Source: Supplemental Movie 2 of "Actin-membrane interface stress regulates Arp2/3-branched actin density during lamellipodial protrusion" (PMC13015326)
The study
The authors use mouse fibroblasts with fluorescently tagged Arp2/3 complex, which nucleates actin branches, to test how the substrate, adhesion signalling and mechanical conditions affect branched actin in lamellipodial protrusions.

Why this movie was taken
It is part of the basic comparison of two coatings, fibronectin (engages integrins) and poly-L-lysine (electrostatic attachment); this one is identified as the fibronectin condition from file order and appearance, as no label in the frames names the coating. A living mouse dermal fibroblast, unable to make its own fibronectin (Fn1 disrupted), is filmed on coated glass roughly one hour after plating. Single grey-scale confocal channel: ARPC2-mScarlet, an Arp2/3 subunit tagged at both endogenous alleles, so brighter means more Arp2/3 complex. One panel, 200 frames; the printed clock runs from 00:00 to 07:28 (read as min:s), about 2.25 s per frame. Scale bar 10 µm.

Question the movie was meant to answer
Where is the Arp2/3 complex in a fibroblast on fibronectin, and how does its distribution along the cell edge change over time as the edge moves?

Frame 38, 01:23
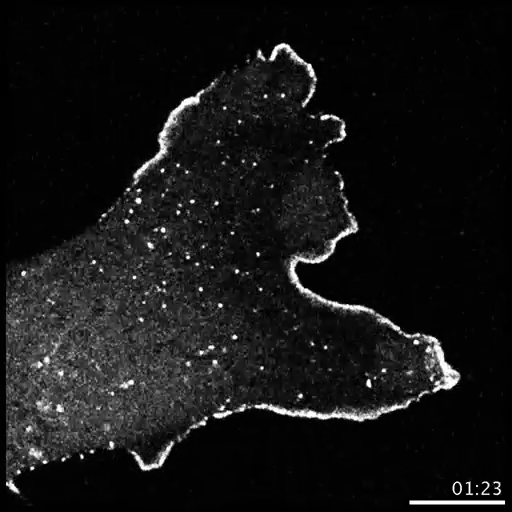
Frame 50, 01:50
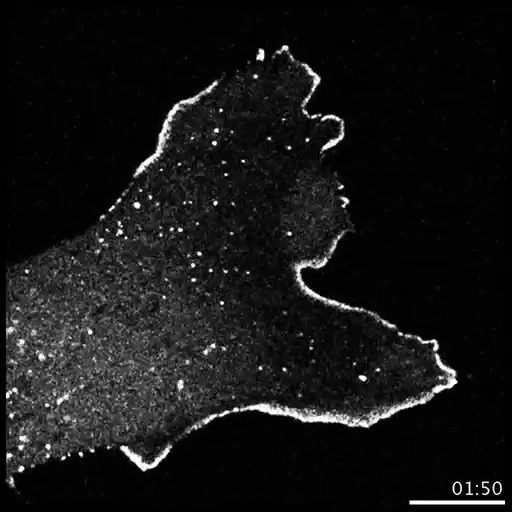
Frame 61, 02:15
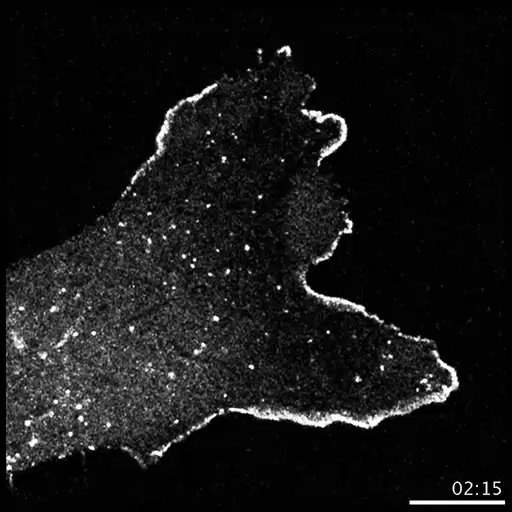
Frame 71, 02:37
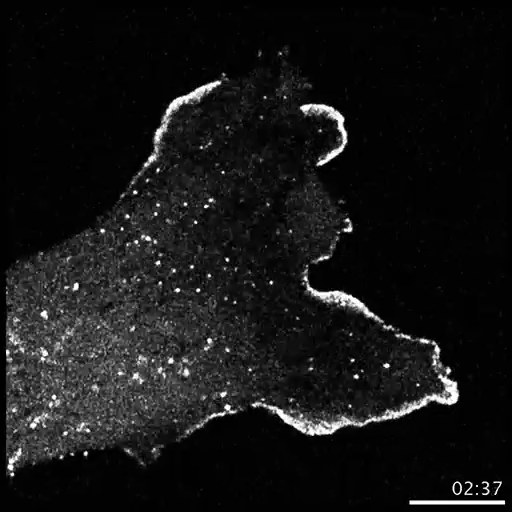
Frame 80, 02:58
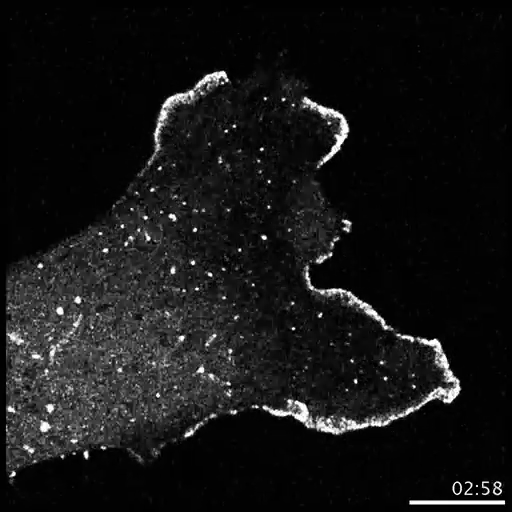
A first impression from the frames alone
A nearly fixed point survives the lobe's collapse and becomes the site of its rebuilding. Seen: the apex peak at 01:03, one of the two isolated bright spots at 01:41-02:19, the spike at 03:18-04:19 and the rebuilt corner at 05:29-05:45 all lie within roughly 1 µm of the same place, although the surrounding edge retreats by several micrometres. ARPC2 re-lines this spike before the neighbouring front joins it. Inference: a persistent adhesion or retraction fibre could hold membrane there and template re-protrusion, giving the edge a positional memory. The middle lobe also leaves a spike but does not regrow there in the movie, so an anchor alone is not sufficient.

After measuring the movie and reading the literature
Leftover spike survives retraction, then is webbed over
In one crawling fibroblast, a thin spike stayed in place when a lobe pulled back, was coated again with the actin-branching Arp2/3 complex before the edges beside it arrived, and was then absorbed into the returning cell sheet; whether it guides that return is unproven.

What the strong claim needs comes first. That a leftover spike remembers where the edge should regrow requires a cutting experiment, which cannot be run here, and at least a tendency for edges to regrow at spikes. The test of that tendency, on the right side of the movie 4 cell, came out null: 4 returning corners were no nearer to 12 earlier spikes than shifted controls (p = 0.45), and only 2 of 4 were within 2 um. The test is small, but positional memory has no support.

What is seen, in one lobe of one cell, is sound. From frame 26 to 154 the foremost point is found in 129 of 129 frames, with a sideways SD of 0.16 um and a fore-aft range of 1.3 um, while the edge beside it withdraws about 4 um. It slips back nearly 1 um and creeps forward again. Its Arp2/3 falls almost to background near frame 81, then returns as dots at the tip and right flank (frames 84-92), dips, and lines both flanks by frames 107-116. The left front joins at about 127 and the right at 139-142. The spike is thus re-lined roughly 90 s before any front reaches it.

Within this cell the evidence on guidance is mixed. A second spot on the same lobe vanished, yet the front re-covered its place by frame 133, so a spike is not necessary. The middle lobe's spike lasted to the end with only a small web at its base, so it is not sufficient. A lower bump re-formed at nearly the same position with no long spike between. The left front was sweeping sideways anyway.

By eye, tips persist through retraction in 3 of 5 other movies, and isolated Arp2/3-lined loops after collapse occur in 1 of 5, movie 4. An adhesive anchor is plausible but untested here: a still fibronectin cell has pointed projections with paxillin streaks, and one digit in movie 14, under different conditions, does too.

The best reading is an attached retraction fibre that is re-lined with branched actin and then absorbed. The source paper shows this cell but measures elsewhere, and none of the text searched or Figures 1-3 and Figure 1 Supplement 2 raises the point. The nearest paper opened, PMC4167701, already describes lamellipodia advancing along and overrunning adherent filopodia in fibroblasts on fibronectin, on a similar time scale. What remains new is narrow: Arp2/3 returning to a leftover spike before its neighbours, in one measured event.

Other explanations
1. Passive corner: fronts return for their own reasons and meet a spike that is still there (about 60% for the regrowth part; compatible with an anchor). For: the left front was already sweeping sideways and re-covered the vanished second spot without a spike; the movie 4 test is null. Against: ARPC2 re-lines the spike while separated from both fronts.
2. Spike templates regrowth (about 15%). For: order of re-lining in this one event. Against: middle-lobe spike near (325,228) lasts to frame 200 with only a small web at its base and no lobe; lower bump fades and re-forms at nearly the same x (about 145-147 px, by eye, about 1.2 um further back) with no long spike between; movie 4 null.
3. Separate structures coinciding (about 5%): against, the continuous track; for, signal near frame 81 is barely above background.
4. Focus change or lifting explaining part of the dimming at frames 74-84 (about 10%): not excluded in one plane without a membrane marker. Splice or display artefact: no support.

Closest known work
PMC4167701 (Hu, Wehrle-Haller, Vogel 2014; OPENED by keyword passages): embryonic fibroblasts on fibronectin; a filopodium makes an integrin adhesion, the lamellipodium advances along the shaft, overruns it (about 120 s to reach it, about 80 s to cross) and typically pauses at its distal end. Same: a lamellipodium advancing along an adherent linear protrusion on fibronectin and taking it in, on a similar time scale. Different: filopodia newly extended rather than left by a collapsed lobe; markers are integrin and vinculin; no Arp2/3 on the shaft ahead of the sheet in the passages read. Left as new: endogenous Arp2/3 returning to a leftover spike before the neighbouring fronts arrive, one event here and qualitatively similar loops in movie 4.
Not opened, abstract openings only: PMC3206032 (integrin adhesion coupled to ventral Arp2/3 waves); PMC7521479 (retraction fibres as proposed memory for spindle orientation).
From memory, unchecked leads: lamellipodia nucleated by filopodia via integrins and Rac1; F-actin bundles orienting lamellipodia in fibroblasts; retraction fibres guiding post-mitotic re-spreading.

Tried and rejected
My earlier eye reading that movie 4's returning corners sit on the leftover spikes: not upheld by measurement (p = 0.45), withdrawn. Chance coincidence of separate structures: disfavoured by the continuous track. Splice or bleaching: none seen. First crops missed the apex, redone. Averaged body-edge columns too noisy to use. 'Middle lobe does not regrow' holds for a lobe, but its base is re-lined and slightly webbed from frame 179. Not possible here: adhesion or membrane imaging of this cell, laser cutting, a regrowth null within the main movie (too few events).

